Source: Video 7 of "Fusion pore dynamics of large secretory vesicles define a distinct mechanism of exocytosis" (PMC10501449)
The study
The authors image ex vivo cultures of naturally secreting salivary glands from third-instar Drosophila larvae. They use drugs and genetics to ask what controls the fusion pore, the opening that joins a secretory vesicle to the apical cell surface.

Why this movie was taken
It belongs to an RNAi screen of eleven genes encoding BAR-domain proteins, which associate with curved membranes. Left panel: SNX1 knockdown. Right panel: SNX6 knockdown. There is no wild-type panel. Green is Glue-GFP (Sgs3-GFP), the vesicle cargo; magenta is LifeAct-Ruby, which labels F-actin. Images are spinning-disk confocal, processed by SRRF super-resolution and intensity-projected, with frames every 13 s. Each panel has its own clock (mm:ss from the start of the video): at the last frame the left reads 12:47 and the right 06:17, so the right panel may pause or repeat. Scale bars 10 µm; the panels differ in magnification.

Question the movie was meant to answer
How do the glue vesicles and F-actin behave over time in glands with SNX1 or SNX6 knocked down?

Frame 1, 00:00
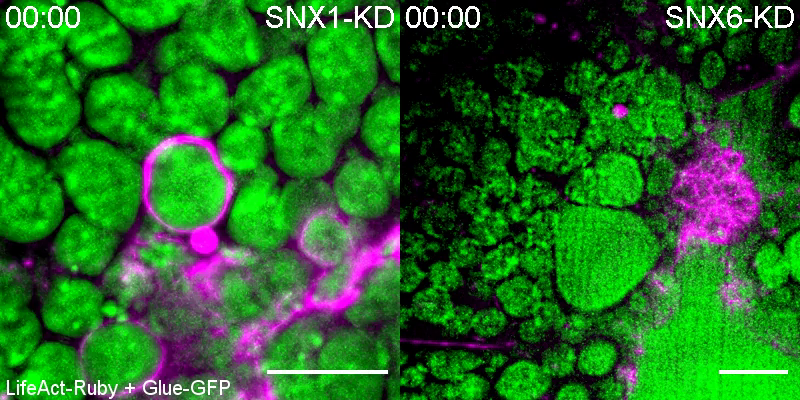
These are secretory cells of the larval salivary gland, packed with micrometre-scale vesicles of mucin-like glue marked by Sgs3-GFP. In normal glands, a vesicle fuses with the apical membrane and opens a pore. Rho1 signalling then builds an actin coat on the vesicle membrane, and myosin II helps squeeze the viscous cargo into the lumen, so a LifeAct-Ruby shell marks a vesicle that has already fused. SNX1 and SNX6 are BAR-domain sorting nexins best known for endosomal retrieval. The screen asks whether losing either one disturbs the pore, the coat or the release of glue.

In the SNX1-knockdown gland, most vesicles are uncoated, with mottled glue, and so are probably unfused. One vesicle about 7 µm wide has a strong, nearly continuous actin coat but is still full, with evenly spread glue, which suggests it fused recently. Two others have fainter coats, near an actin-rich band that is probably apical cortex. The dense actin ball touching the coated vesicle may be the remnant of an earlier, collapsed vesicle.

The SNX6-knockdown cells hold vesicles of very uneven size, many small and irregular, beside a smooth compartment about 15 µm across. The broad pool of glue is probably lumen, and the actin meshwork beside it may be a contracting vesicle or folded apical membrane. Without a wild-type panel, I can't yet attribute these features to the knockdowns.

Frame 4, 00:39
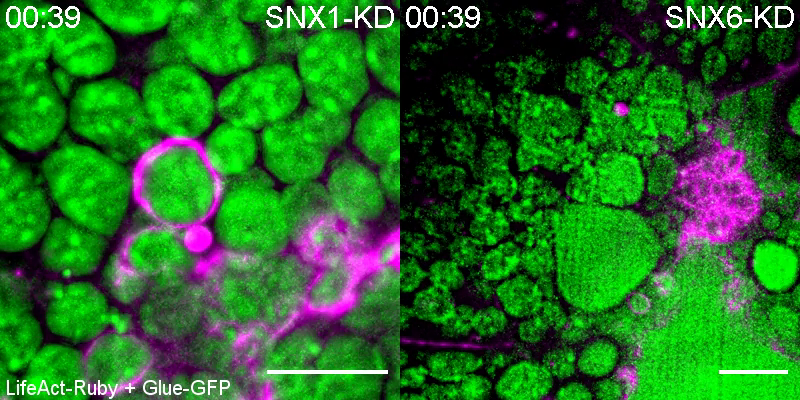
In the SNX1-knockdown gland, the large fused vesicle is reinforcing its actin coat more than it is emptying. Its LifeAct shell thickens, mainly on the side away from the lumen-facing ball, and the dent on its flank smooths out, yet it shrinks only slightly and stays full of glue. Actomyosin tension is probably building against viscous cargo. Just below, another glue-filled vesicle gains a clear actin outline, so it has probably fused too. The coated vesicle at the lower left becomes smaller and dimmer, and the one by the apical band loses its crisp ring to a cloud of actin around fading glue. Both fit release and collapse, though focal drift could contribute.

In the SNX6-knockdown gland, a two-lobed, mottled vesicle at the field edge turns bright and uniform between 13 and 26 s, then swells and rounds up without an actin coat. This could be merging of two vesicles or fusion with the apical surface, because wild-type vesicles in this study also swell, brighten and even out when they fuse, before actin arrives. Between the large compartment and the probable lumen, a vesicle about 3 µm wide shows a complete LifeAct ring by 00:26, so SNX6-depleted cells can probably coat a fused vesicle. The actin meshwork does not contract.

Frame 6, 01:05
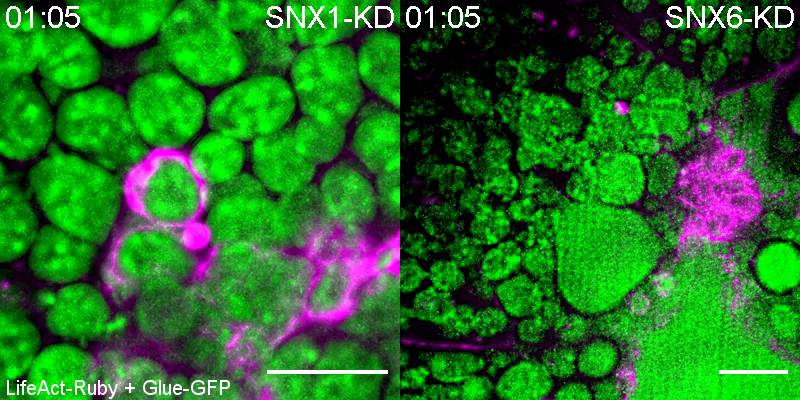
In the SNX1-knockdown gland, the large fused vesicle has moved from reinforcing its coat to emptying. Its glue shrinks steadily from about 6 µm across to 4–5 µm, while the outer actin outline contracts less. The remaining glue stays against the side touching the actin ball, and LifeAct builds into a thick, uneven crescent opposite. Asymmetric actomyosin squeezing is probably driving cargo toward a pore near the ball, although the pore itself isn't visible. The crescent may contain crumpling membrane as well as new actin, or a tilted wall flattened by the projection. SNX1-depleted cells can therefore still coat and squeeze at least this vesicle. The one below keeps its coat and most of its glue, so it is probably at an earlier stage, while the lower-left coated vesicle has almost faded from view.

In the SNX6-knockdown gland, the rounded body at the field edge remains bright and uncoated. About 40 s without actin cannot separate vesicle–vesicle fusion from exocytosis, since coats normally lag the pore by 57 ± 18 s (PMC4686765). At the lumen edge the small ringed vesicle keeps its coat, and a neighbour of similar size gathers patchy LifeAct around bright glue. The actin meshwork does not shrink.

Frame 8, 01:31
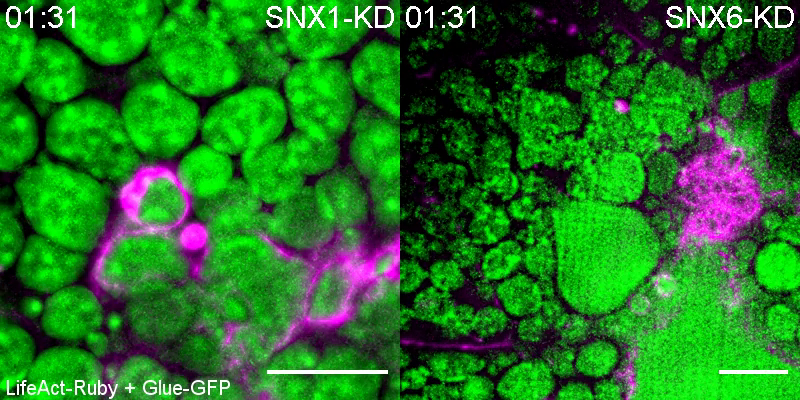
In the SNX1-knockdown gland, the large fused vesicle keeps squeezing out glue, and its outer coat now contracts along with the contents. The glue narrows from about 4.5 to 3.5 µm and the LifeAct outline from nearly 7 to under 6 µm. The thick actin crescent persists on the far side, so actomyosin is probably gathering the membrane inward there as cargo leaves. A gap has opened between the coat and the dense actin ball, which weakens my earlier suggestion that the pore lies right beside the ball; a narrow connection out of the projected planes remains possible.

The vesicle below gains stronger actin along its outer flank while staying full of glue, as expected of an earlier stage in the same sequence. Nearer the apical band, an actin arc sharpens along a broad glue-filled profile, perhaps another fused vesicle or folded apical membrane.

In the SNX6-knockdown gland, the large compartment stays about 15 µm wide but its glue brightens by roughly 10% while the probable lumen holds steady, and the dark seam to the vesicle above begins to fill in. Contents may be starting to mix, or the interior may be losing acidity; a slow focal shift could also contribute. There is still no contraction or release.

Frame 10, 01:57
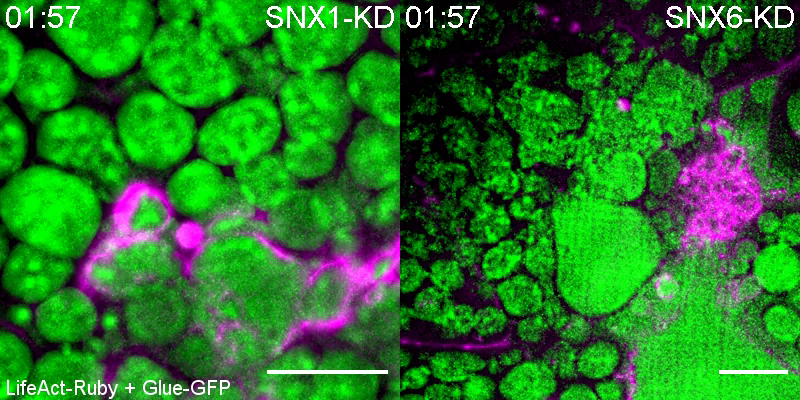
In the SNX1-knockdown gland, a large uncoated vesicle beside the squeezing pair has probably just fused with the apical surface. Within one 13 s step, at 01:44, its mottled glue turns bright and nearly uniform, and over two steps it swells from about 7.3 to 8.0 µm across as its angular outline rounds up. Wild-type vesicles in this study swell, brighten and even out in the same way at fusion, probably because the opening pore neutralises an acidic interior and lets the glue hydrate. The pore isn't visible, so fusion with another vesicle remains possible. It has no actin shell yet, as expected if coating follows fusion.

The older coated vesicle keeps emptying: its glue is now a roughly 3 µm wedge inside a shrinking, angular coat. The vesicle below loses its crisp outline to diffuse actin over dimmer glue, and the actin-ringed one by the apical band flattens into a thick actin streak. Both suggest collapse, although the tissue shifted, so a focus change may contribute.

In the SNX6-knockdown gland, the large compartment brightens a little more and its seam with the vesicle above keeps filling in, so the two may be joining. The first small ringed vesicle at the lumen edge loses its coat, while its neighbour keeps bright glue under a thick LifeAct crescent.

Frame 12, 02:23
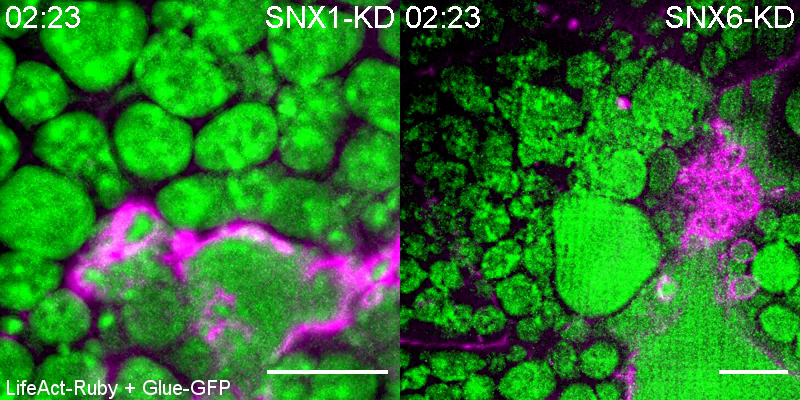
In the SNX6-knockdown gland, two vesicles about 3–4 µm across at the edge of the probable lumen, next to the bright rounded body, gain distinct LifeAct rings, first faintly at 01:57 and clearly by 02:23. They have probably fused and recruited actin coats, adding to the small coated vesicles already seen beside the large compartment. Their glue is dim, so they may instead be partly emptied vesicles moving into focus. The seam between the large compartment and the vesicle above is now a broken, dotted line without any actin, which fits continued joining. The actin meshwork does not contract.

In the SNX1-knockdown gland, the old coated vesicle is near the end of emptying: its glue narrows to a sliver about 1.5–2 µm wide while crumpled membrane and actin probably thicken the coat. The actin ball loses its round outline and joins a strengthening actin arc over the broad glue-filled profile, consistent with a remnant merging into apical cortex, though continued tissue drift could align them. The large vesicle that brightened at 01:44 stays round and about 8 µm across, and its even glue dims gradually. About 40 s without actin is within the usual lag between pore opening and coating (57 ± 18 s; PMC4686765), so fusion remains the best reading.

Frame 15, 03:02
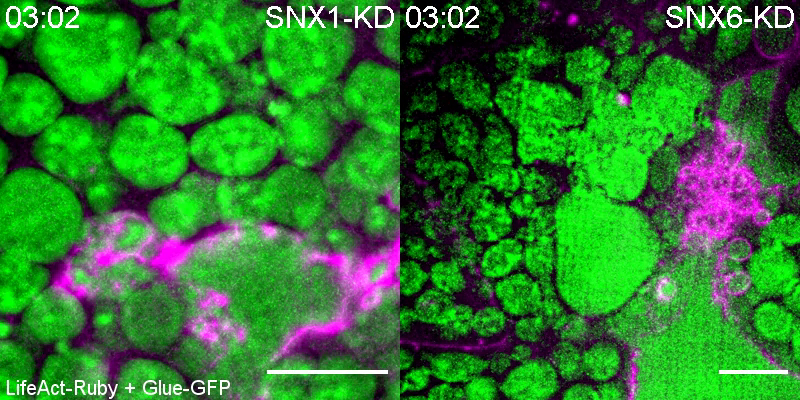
In the SNX1-knockdown gland, the old coated vesicle is probably dismantling its actin coat now that most of its glue is out. Its thick LifeAct crescent thins steadily and opens into a looser mesh around a residual glue sliver that hardly shrinks further, suggesting that squeezing has slowed as the actin turns over. A focus change could exaggerate this, because the small uncoated vesicle beside the actin patch also blurs. The large vesicle that brightened at 01:44 remains swollen and evenly filled, with at most a trace of actin at its rim by 03:02, almost 80 s after its probable fusion. The broad glue-filled profile keeps its size while its bordering actin arc thins, so it now looks more like lumen bounded by apical cortex than a contracting vesicle.

In the SNX6-knockdown gland, the irregular, mottled compartments above the large smooth one become brighter and more uniform between 02:23 and 02:49, without gaining actin, after the smooth compartment itself brightened. Their contents may be merging by vesicle–vesicle fusion, although a focal shift remains possible. The two LifeAct rings near the lumen persist at about 3 µm without clear shrinkage, supporting real coated vesicles but not yet showing release.

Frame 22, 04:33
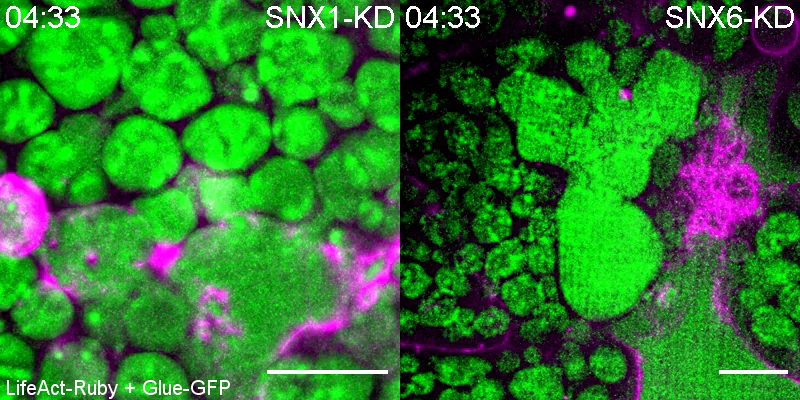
In the SNX1-knockdown gland, the large vesicle that swelled and brightened at 01:44 now coats and squeezes, so that flash was very probably its fusion. A thin LifeAct arc appears at 03:15, about 90 s after the flash, runs around most of the visible edge by 03:28, and then thickens. After about 04:07 it contracts inward as its glue dims, so actomyosin is probably driving release, though part of it lies outside the field. The lag exceeds the reported 57 ± 18 s (PMC4686765), but one vesicle cannot show an SNX1 effect.

A small vesicle beside the dense actin patch repeats the first step: its glue brightens and evens out at 03:54, it swells from under 4 to about 5 µm, and by 04:33 its border with the broad, dim glue profile disappears, as if a pore has widened there. The old emptied vesicle has lost its mesh to that profile, perhaps lumen.

In the SNX6-knockdown gland, the dotted seam above the large smooth compartment is still visible at 03:15 but mostly gone by 03:41, leaving continuous glue through a broad, actin-free neck. Near the lumen, one LifeAct ring shrinks from about 3 to 2 µm by 03:28 and vanishes, while its twin keeps its size and fades. This selective shrinkage suggests contraction, though focal drift may contribute.

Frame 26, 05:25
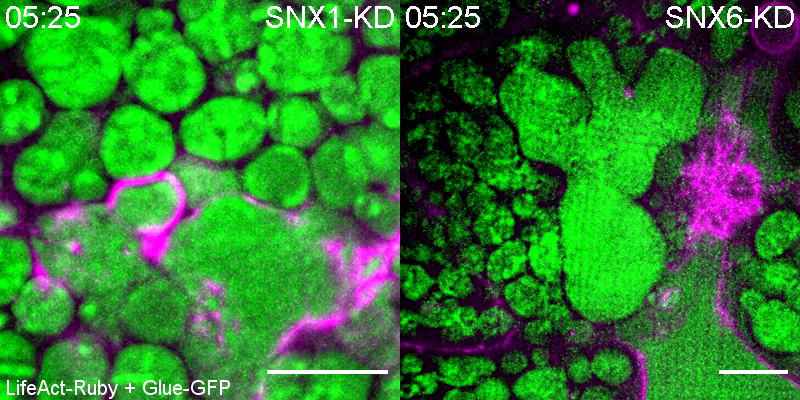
In the SNX1-knockdown gland, the small vesicle that brightened and swelled at 03:54 builds an actin coat within seconds. Bare but evenly filled with glue at 04:46, it has a thin LifeAct arc by 04:59, about 65 s after its probable fusion, and the arc thickens through 05:25. The coat is a horseshoe, open where the vesicle's border with the broad, dim glue-filled profile had already vanished, which supports that profile being lumen. Wild-type vesicles in this study also coat as a horseshoe open at a wide pore, so the gap of roughly 3 µm is probably the pore region, although overlap in the projection or patchy coating could mimic one. Its glue dims slightly while its size barely changes, so squeezing has hardly begun.

The large coated vesicle at the field edge collapses: actin closes over its shrinking glue by 04:59 and is almost gone by 05:25, more than the slight tissue drift would explain.

In the SNX6-knockdown gland, the joined compartments stay uncoated while the upper one's mottled glue evens out, consistent with mixing after vesicle–vesicle fusion. The actin meshwork shows no clear contraction.

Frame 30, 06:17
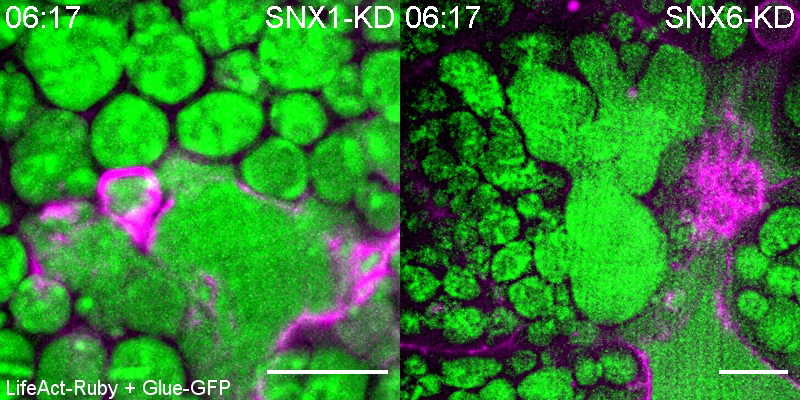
In the SNX1-knockdown gland, the newly coated vesicle closes its actin shell and squeezes. The LifeAct horseshoe extends down its open flank and nearly closes by 05:51, then thickens as the glue narrows from about 5 to 3.5 µm and the outer coat from about 6.4 to 5.3 µm. Actomyosin contraction is probably expelling cargo, with actin and crumpling membrane filling the widening shell. Wild-type vesicles in this study likewise narrow a wide, open neck while their coats contract, so the closing gap is probably a constricting pore; late coating of that flank would look similar. The wedge of dense actin stays attached at the vesicle's base and may mark its junction with apical cortex. The bare vesicle above stays full, so actin assembly is confined to the fused vesicle.

In the SNX6-knockdown gland, an elongated mottled body beside the upper compartment brightens from 05:51 without gaining actin. Its end nearest that compartment brightens first and the far end follows by 06:17, while a neighbour stays dim. Glue or a change in pH may be spreading from the joined compartments through a new vesicle–vesicle fusion, although a slight focal shift could contribute. The joined compartments remain uncoated and show no release.

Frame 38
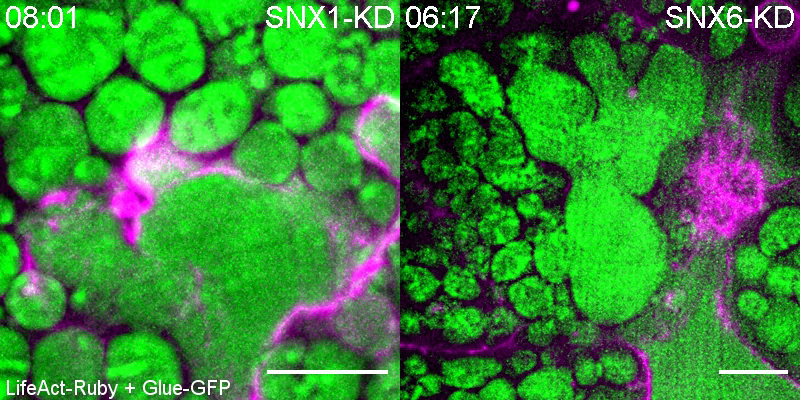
In the SNX1-knockdown gland, the coated vesicle finishes its exocytic cycle by collapsing. Its glue is still about 3 µm across at 06:30 but mostly gone by 06:56, and the LifeAct shell folds into a dense knot by 07:22, about two and a half minutes after coating began. The vesicle collapses toward the actin wedge at its base, which supports that as its junction with the apical surface. The knot then persists, probably as crumpled membrane and actin not yet absorbed or disassembled.

Next to the knot, actin builds from 06:56 to 08:01 around a lens of glue between the bare vesicles and the probable lumen. This could be a fused vesicle seen obliquely or reinforced apical cortex; the hazy overlap of actin and glue suggests a tilted wall. At the field edge, another glue-filled vesicle shows an actin arc by 06:56 that thickens, so SNX1-depleted cells probably keep starting new coats, though focal drift may contribute.

The SNX6-knockdown recording is held at 06:17 and adds nothing.

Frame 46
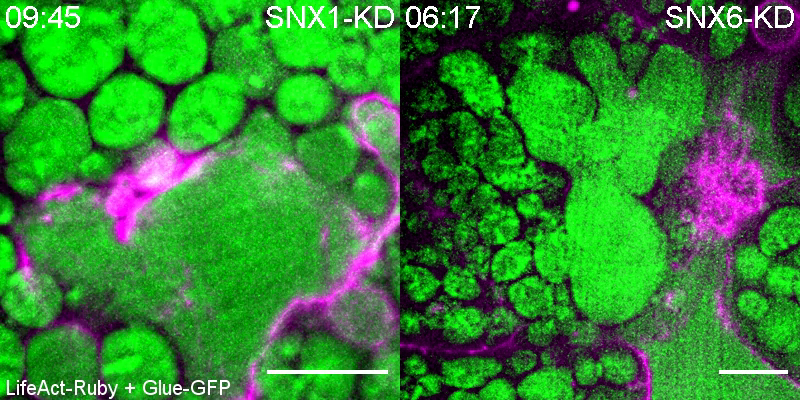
In the SNX1-knockdown gland, a dim, evenly filled vesicle about 5 µm wide becomes continuous with the probable lumen. Its boundary, marked at first by a thin LifeAct line, blurs by 08:40, and by 09:32 glue runs through a broad opening, leaving only actin fragments at its edge. Some wild-type vesicles in this study release by full collapse, widening into the apical surface before any coat forms, so a missing actin shell does not rule out exocytosis. No swelling or brightening marks a fusion here, however, and a tilted lumen wall moving into focus is equally plausible, especially as the vesicle at the lower left of the lumen also blurs.

Beside the old knot, the glue lens rounds into a compact, actin-rich body by 08:53 and then dims and shrinks slightly, which favours a contracting fused vesicle seen obliquely over cortex alone. At the field edge, the coated vesicle contracts as its actin closes into a smaller ring around fading glue, supporting active squeezing. Beyond the apical band, a dim, evenly filled vesicle about 6 µm wide gains a thin actin outline from about 08:40, so it has probably fused. Neighbouring bare vesicles remain full.

The SNX6-knockdown recording is still held at 06:17.

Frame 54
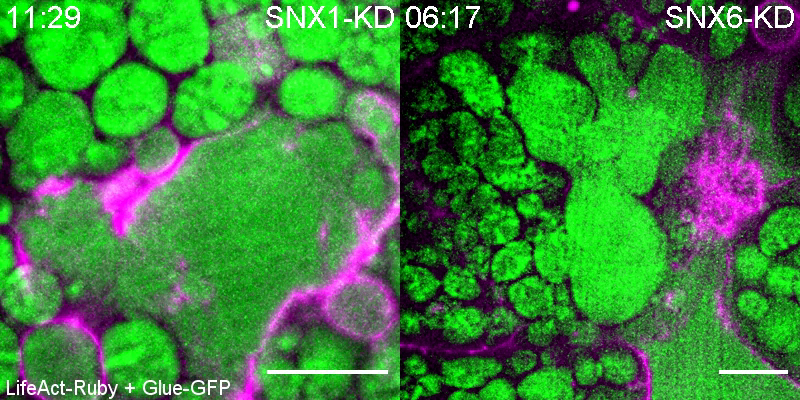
In the SNX1-knockdown gland, the fused vesicle beside the old knot does not collapse. The actin–glue haze clears from its cytoplasmic side by 10:24, leaving a round, dim vesicle about 3.5 µm wide that barely shrinks and sits against thick apical actin. This weakens my earlier reading of contraction: its coat may be disassembling before full emptying, or focus may be moving from a tilted actin wall into the vesicle's interior.

New coats are still forming. A dim, evenly filled vesicle below the lumen gains a clear LifeAct arch, mainly after 10:37, and another beyond the apical band strengthens its ring while staying round. Both fit fusion before coating, with little squeezing yet. The coated vesicle at the field edge loses its crisp ring, probably late in its cycle.

Another uncoated, dim vesicle near the lumen edge loses its boundary by 11:16. Wide opening is possible, but focal drift remains plausible.

The SNX6-knockdown recording is still held at 06:17.

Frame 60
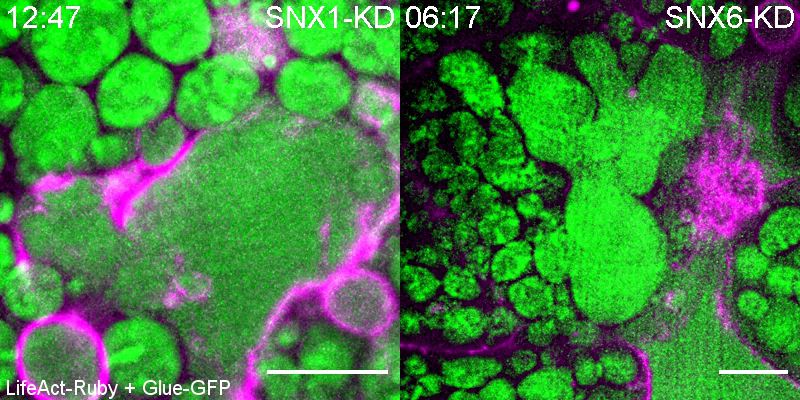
In the SNX1-knockdown gland, the fused vesicle at the lower left completes the coating step. Its LifeAct arch thickens and extends down both flanks until nearly all of its visible edge is lined, yet it stays about 7 µm wide and its dim, even glue barely narrows. Actin assembly is therefore again running ahead of squeezing. The ringed vesicle beyond the apical band is different: its actin thickens, but it has kept its roughly 6 µm width for about four minutes since its outline appeared, whereas other coated vesicles here contracted within about a minute. It may be stalled, a behaviour that also occurs in wild-type glands in this study.

The small vesicle beside the old knot still does not collapse. It loses more of its surrounding actin haze, which fits coat disassembly or a focal shift. Among the bare vesicles above, a dim profile gathers diffuse LifeAct, perhaps a coat seen face-on. Small actin loops sharpen within the probable lumen, perhaps collapsed vesicle membrane or apical folds seen face-on.

The SNX6-knockdown recording remains held. Overall, SNX1 loss permits fusion, coating, contraction and collapse in several vesicles. For SNX6, small vesicles coat and one appears to contract, but emptying of the large uncoated compartments is unproven. Without a wild-type panel, subtler defects can't be judged.

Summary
Salivary gland cells release viscous glue by fusing large vesicles with the apical membrane, coating them with actin, then squeezing them with actomyosin. In the SNX1-knockdown gland, a vesicle already coated at 00:00 loses most of its glue by 02:23, and its actin loosens by 03:02. A second swells and brightens at 01:44, probably on fusing, gains its coat from 03:15, contracts after 04:07 and has almost collapsed by 05:25. A third brightens at 03:54, swells, opens toward the probable lumen, begins coating by 04:59, nearly closes its shell by 05:51 and folds into an actin knot by 07:22. Bare neighbours stay full, so actin assembly is selective. At 12:47 one newly coated vesicle has yet to contract, and another has held its size for about four minutes and may be stalled. The pool of glue, probably lumen, also broadens.

In the SNX6-knockdown gland, small vesicles at the lumen edge carry LifeAct rings from 00:26. One ring shrinks and disappears between 03:02 and 03:54. A large smooth compartment brightens from about 01:05 and becomes continuous with irregular compartments above it, mostly by 03:41, without gaining actin. The recording holds at 06:17.

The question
The movie answers partly. After SNX1 knockdown, glue vesicles still fuse, coat with F-actin, shrink and collapse, so none of these steps is blocked. The 01:44–05:25 and 03:54–07:22 sequences show this best. Their lags from probable fusion to coat, about 90 and 65 s, compare with 57 ± 18 s reported in control glands (PMC4686765), but two vesicles cannot establish a delay. After SNX6 knockdown, several small vesicles coat and one probably contracts (03:02–03:54), while large uncoated compartments join and stay full (01:05–06:17). Pores are inferred, not resolved. With no wild-type panel, one gland shown per knockdown, different magnifications and a shorter SNX6 recording, neither normal kinetics nor a subtle defect can be established.

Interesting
1. SNX6-depleted compartments merge without actin, and at 05:51–06:17 brightening spreads into another body from the end nearest them. They could be joining inside the cell, or by compound exocytosis through a narrow pore: staying brighter than the lumen does not exclude a pore, since wild-type fused vesicles in this study stay bright for minutes, and blocking actin causes fused vesicles to expand and merge (PMC4686765). Retromer loss also makes enlarged, glue-filled endosomes (PMC7847263). I am moderately sure they join, but unsure that SNX6 loss is responsible. A lumenal dye, Rab7 and membrane markers, controls and SNX6 rescue would separate these.

2. SNX1-depleted vesicles brighten, even out and swell about a minute or more before actin appears, at 01:44 and 03:54, as wild-type vesicles do on fusing. Pore opening may hydrate the glue and raise its pH before the coat assembles. I am confident of the order in these two vesicles, less so of the cause. An extracellular dye, a pH sensor and LifeAct imaged together would test it.

3. Actin builds unevenly around contracting SNX1-depleted vesicles, as a crescent at 01:31 and a horseshoe at 05:25 whose open side then closes. Wild-type coats show a similar open neck that narrows, so this may be a pore that widens and is then constricted, with SNX1 dispensable. I am confident of the asymmetry but not of the pore. Imaging myosin II and a pore marker in 3D, in control and knockdown glands, would show whether force aligns with the pore.

